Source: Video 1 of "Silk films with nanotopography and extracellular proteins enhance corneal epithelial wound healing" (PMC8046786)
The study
The authors grow corneal epithelial cells on glass or on silk films that are flat or carry parallel ridges 2000, 1000 or 800 nm wide, with or without a protein coating such as collagen I. They study cell attachment, growth and the closing of scratch wounds, and test the Cdc42 inhibitor ML141.

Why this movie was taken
It appears to belong to the scratch assays, in which a confluent layer of primary rabbit corneal epithelial cells is scratched with a soft silicone tip, perpendicular to any ridges, and filmed live. The caption gives only the video number, so the surface, coating and any inhibitor are unknown. It is a single grey panel of transmitted light (the paper says phase contrast) with no fluorescent marker. Scratch assays were imaged every 20 min for up to 15 h, but no clock is printed and this movie's interval is not stated. Scale bar 20 µm.

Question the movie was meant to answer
How do the cells at the edge of a scratch behave over time on the surface beneath them, and what shape does the edge take?

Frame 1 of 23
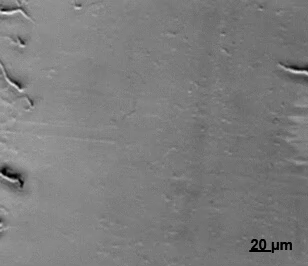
The system is a sheet of primary rabbit corneal epithelial cells that has lost a strip of its members, leaving a wound for the survivors to cover. In an intact corneal epithelium, cadherin junctions tie neighbours together and integrins anchor them to the matrix below. Work in this and other epithelia shows that losing neighbours on one side makes edge cells polarise: Rac and Cdc42 drive actin into lamellipodia and filopodia, new adhesions grip the substrate, and followers are pulled along through the junctions. The cornea relies on this migration to cover abrasions before division restores cell numbers. The experiment asks how the substrate shapes that advance, and whether the front stays straight or breaks into fingers.

Here the sheet has barely entered the wound. Roughly 250 µm of substrate lies almost bare, carrying only small specks, probably debris or matrix left by the scratch. On one side, faint pale projections with pointed tips reach about 25 µm in and are probably thin lamellae of cells still out of view, so the response has probably already begun. No cells can be recognised on the other side: its sharp, high-contrast curls look more like residue or damaged substrate than cell borders, and a similar piece lies beside the projections. Two faint streaks run from that far side less than halfway across the gap; they could be ridges, scrape marks or residue, so the surface remains undetermined.

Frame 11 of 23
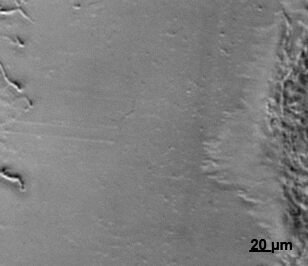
The epithelium on one side has polarised and is crawling into the wound as a connected sheet. Its edge cells have spread a thin, smooth, organelle-poor lamella whose leading point is roughly 70 µm beyond the faint projections of frame 1, now confirmed as early lamellae. The lamella came first, as a broad, fairly even edge; from about frame 6 one lobe pulled ahead of its flanks, and granular, thick cell bodies followed into the field from frame 8, now along a fairly straight line. Short ribs along the lobe's tip point forward, probably ruffles or actin-rich microspikes. Branched actin probably pushes this edge while adhesions behind it let myosin haul the bodies forward, but neither is visible here.

The specks and streaks in the gap stayed put, so this is migration rather than drift. The sharp structures on the far side barely changed, which supports reading them as residue or substrate damage, and only one living margin is demonstrated so far. Each recorded image is repeated for two or three frames, so this advance spans only four recording steps, with the tip gaining roughly 10 to 25 µm in each.

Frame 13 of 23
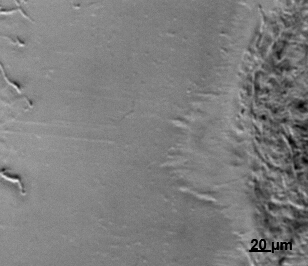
The epithelium keeps crawling into the wound as one connected sheet, with its thin front slightly outrunning its thick bodies. Over this one recording step the granular bodies gained about 26 to 29 µm and the leading lobe about 35 µm, so the lamella deepened a little, from roughly 60 to 65 µm. Protrusion therefore leads, but the bodies follow closely, which suggests it is coupled to traction and contraction that bring them forward. A boundary-like line among the bodies moved with them and kept its orientation, which fits neighbours holding their places, probably through cadherin junctions; in human corneal limbal sheets on flat silk, blocking E-cadherin more than halved migration rate (PMC3504005).

The lobe still leads, but the flanks have advanced too, reaching substrate specks that stayed put. The margin is therefore bowed at its thin edge, with a fairly straight body front and no multicellular finger. Short ribs, probably ruffles or microspikes, still mark the tip, and a longer oblique fold borders the lobe, perhaps a ruffle where the lamella lifts. If recordings were 20 min apart, the bodies would be moving at about 80 µm/h, faster than the 28 to 54 µm/h of wild-type mouse corneal cultures (PMC1563477), so the interval was probably longer.

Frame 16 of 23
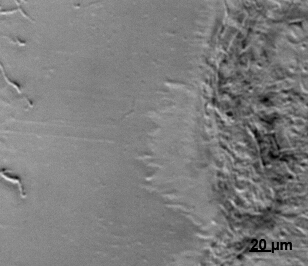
The epithelium keeps advancing as a mechanically coupled sheet, perhaps slightly faster than before. Its thick bodies moved about 28 to 32 µm in this recording step, against 26 to 29 µm in the previous one. The boundary-like line and dark spots among the followers travelled roughly that far too and kept their spacing, so followers move with the front without visibly changing places. That fits junctional coupling, probably with followers also generating traction.

The leading lamella gained less, roughly 20 µm, so its depth fell back from about 65 to just under 60 µm; contraction may be bringing bodies forward slightly faster than the tip protrudes. The lobe has widened along the wound margin, and granular bodies on one flank have caught up most, leaving only a narrow lamella there. Its tip is now more toothed, with short ribs and oblique folds, probably ruffles or places where the edge lifts or retracts between adhesions.

The thin edge remains bowed and finely serrated, but no multicellular finger has formed.

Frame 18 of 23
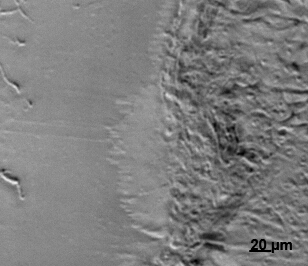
The epithelium's thick bodies keep gaining on its leading edge. The body front and the followers advanced about 36 µm in this recording step, against about 28 to 32 µm in the last, so the pace is building gradually rather than surging. The foremost lamella gained about 30 µm, and the broad lobe has shortened from nearly 60 to just over 50 µm. That supports the earlier suspicion that bodies are hauled forward faster than the tip protrudes; the cause is probably stronger traction or weaker resistance from behind. Uneven recording times could mimic the small speed-up, but not the shortening.

Marks far behind the margin travelled as far as those near it, so the sheet remains coupled deep behind its front. Farther back, newly entered tissue looks smoother, with long lines running roughly along the direction of travel, perhaps borders of flatter, stretched cells.

The lobe's flanks advanced too, and its serrated tip has reached the ends of the substrate streaks without visibly stalling or turning. The margin stays bowed, without multicellular fingers.

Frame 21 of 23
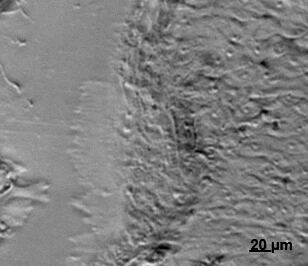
The wound is now closing from both sides. A second group of cells has crawled in from the opposite margin, spreading a pale lamella with pointed tips over part of the stationary residue, to within about 20 µm of the oncoming sheet. A dark patch has also appeared at the border farther along that side, perhaps more cells arriving. This updates my earlier view that only one living margin was demonstrated. The two fronts have not touched, so contact inhibition is not yet testable.

The main sheet's bodies and most of its followers moved about 36 µm again, and its lamella about 35 µm. The pace has therefore levelled off, and the lamella is just under 50 µm deep, with protrusion and traction nearly balanced. One flank has caught up with the lobe, straightening much of the serrated edge; the other still lags behind an abrupt step. No multicellular finger has formed.

Behind the thick granular front band, followers look flatter, with rounded outlines that are probably nuclei. They have probably spread as the sheet stretched to cover more area.

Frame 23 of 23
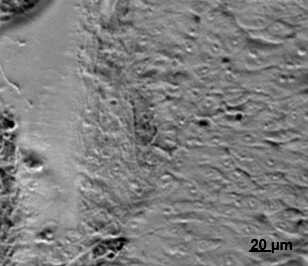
The wound is now sealing along one stretch, where the two epithelial fronts appear to have met. The 20 µm of bare substrate between their lamellae is gone there, replaced by a continuous pale zone in which neither free edge can be traced. The lamellae may abut or overlap; new cadherin junctions would be the expected next step, but they cannot be seen here. Two dark, refractile structures in this zone are perhaps lamellae buckling on contact, or trapped debris.

Thick bodies of the opposite group have entered, leaving about 55 µm between the two body fronts. Farther along the margin the wound is still open, with the residue still uncovered, and is bordered by another granular mass with a smooth, curved edge that has grown from the dark patch of frame 21.

The main sheet kept its pace: bodies and followers near its front moved about 38 µm, close to the last two steps, while those farthest back moved about 34 µm, which supports gentle stretching of the sheet. Contact has not visibly stopped it, but the moment of contact fell within this one step, so any contact inhibition may need longer to show. Its margin is fairly straight, and the movie ends with closure incomplete and no multicellular fingers.

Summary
A scratched corneal epithelium closes its wound by collective crawling. In such sheets, edge cells generally push with branched actin and pull through integrin adhesions, while cadherin junctions keep followers attached; none of these molecules is visible here. The gap is nearly bare in frame 1, with early lamellae on one side. By frame 11 that margin has spread a broad, thin lamella, with thick cell bodies behind. Each recorded image is repeated for two or three frames, so the movie holds only ten distinct images. From image to image, between frames 11 and 23, the sheet moves about 26, 32, 36, 36 and 37 µm: the pace builds gradually, then levels off. The bodies cover about 145 µm between frames 13 and 23, and follower marks largely keep pace, which supports mechanical coupling. Cells from the opposite margin appear by frame 21. By frame 23 the fronts appear to have met along one stretch, while another stays open. The interval is unconfirmed. At 20 min per image the movie would last 3 h and the bodies would average roughly 110 µm/h, well above the 28 to 54 µm/h of wild-type mouse corneal epithelial cultures (PMC1563477), so the true interval was probably longer.

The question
The movie answers this partly. Edge behaviour is clear: the main margin advances as one cohesive sheet behind a lamella about 50 to 65 µm deep at its leading lobe. Its body front is fairly straight, while its thin edge is bowed and serrated (frames 13 and 16), then straightens unevenly (frame 21). No multicellular finger forms in this field. The opposite margin is less uniform, with pointed lamellae in frame 21 and a smooth, curved granular mass in frame 23. The substrate's role is not answered: surface, coating and inhibitor are unknown, and the faint streaks cannot be identified as ridges. No regular ridge pattern is resolved on the bare substrate, which does not exclude fine or low-contrast ridges. Later edge shape may also be affected by the approaching opposite cells.

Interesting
1. A thick granular band persists behind the lamella, while flatter followers with probable nuclei appear farther back (frames 21 and 23). In the last step the rearmost followers moved about 34 µm and those near the front about 38 µm, which fits a sheet being stretched. Front cells may be contracting or piled up. The pattern is clear, the cause uncertain. Confocal height maps, nuclear labelling and traction microscopy would test it.

2. The leading lamella shortens while the bodies keep their pace: the lobe goes from about 65 µm deep in frame 13 to just under 50 µm in frame 21. Bodies may be hauled forward faster than the tip protrudes, or protrusion may be weakening. The shortening does not depend on frame timing, but it is one lobe in one movie. Labelled actin and adhesions, with Arp2/3 and myosin inhibition, would separate the two.

3. Dark, vacuole-like patches travel with the sheet, one just behind the granular band (followed from frame 16 to 23). They may be stressed or dying cells, cells being extruded, or debris carried on top. They are reliably visible, but their identity is a guess. A caspase reporter, a membrane-integrity dye and confocal sections would distinguish these.

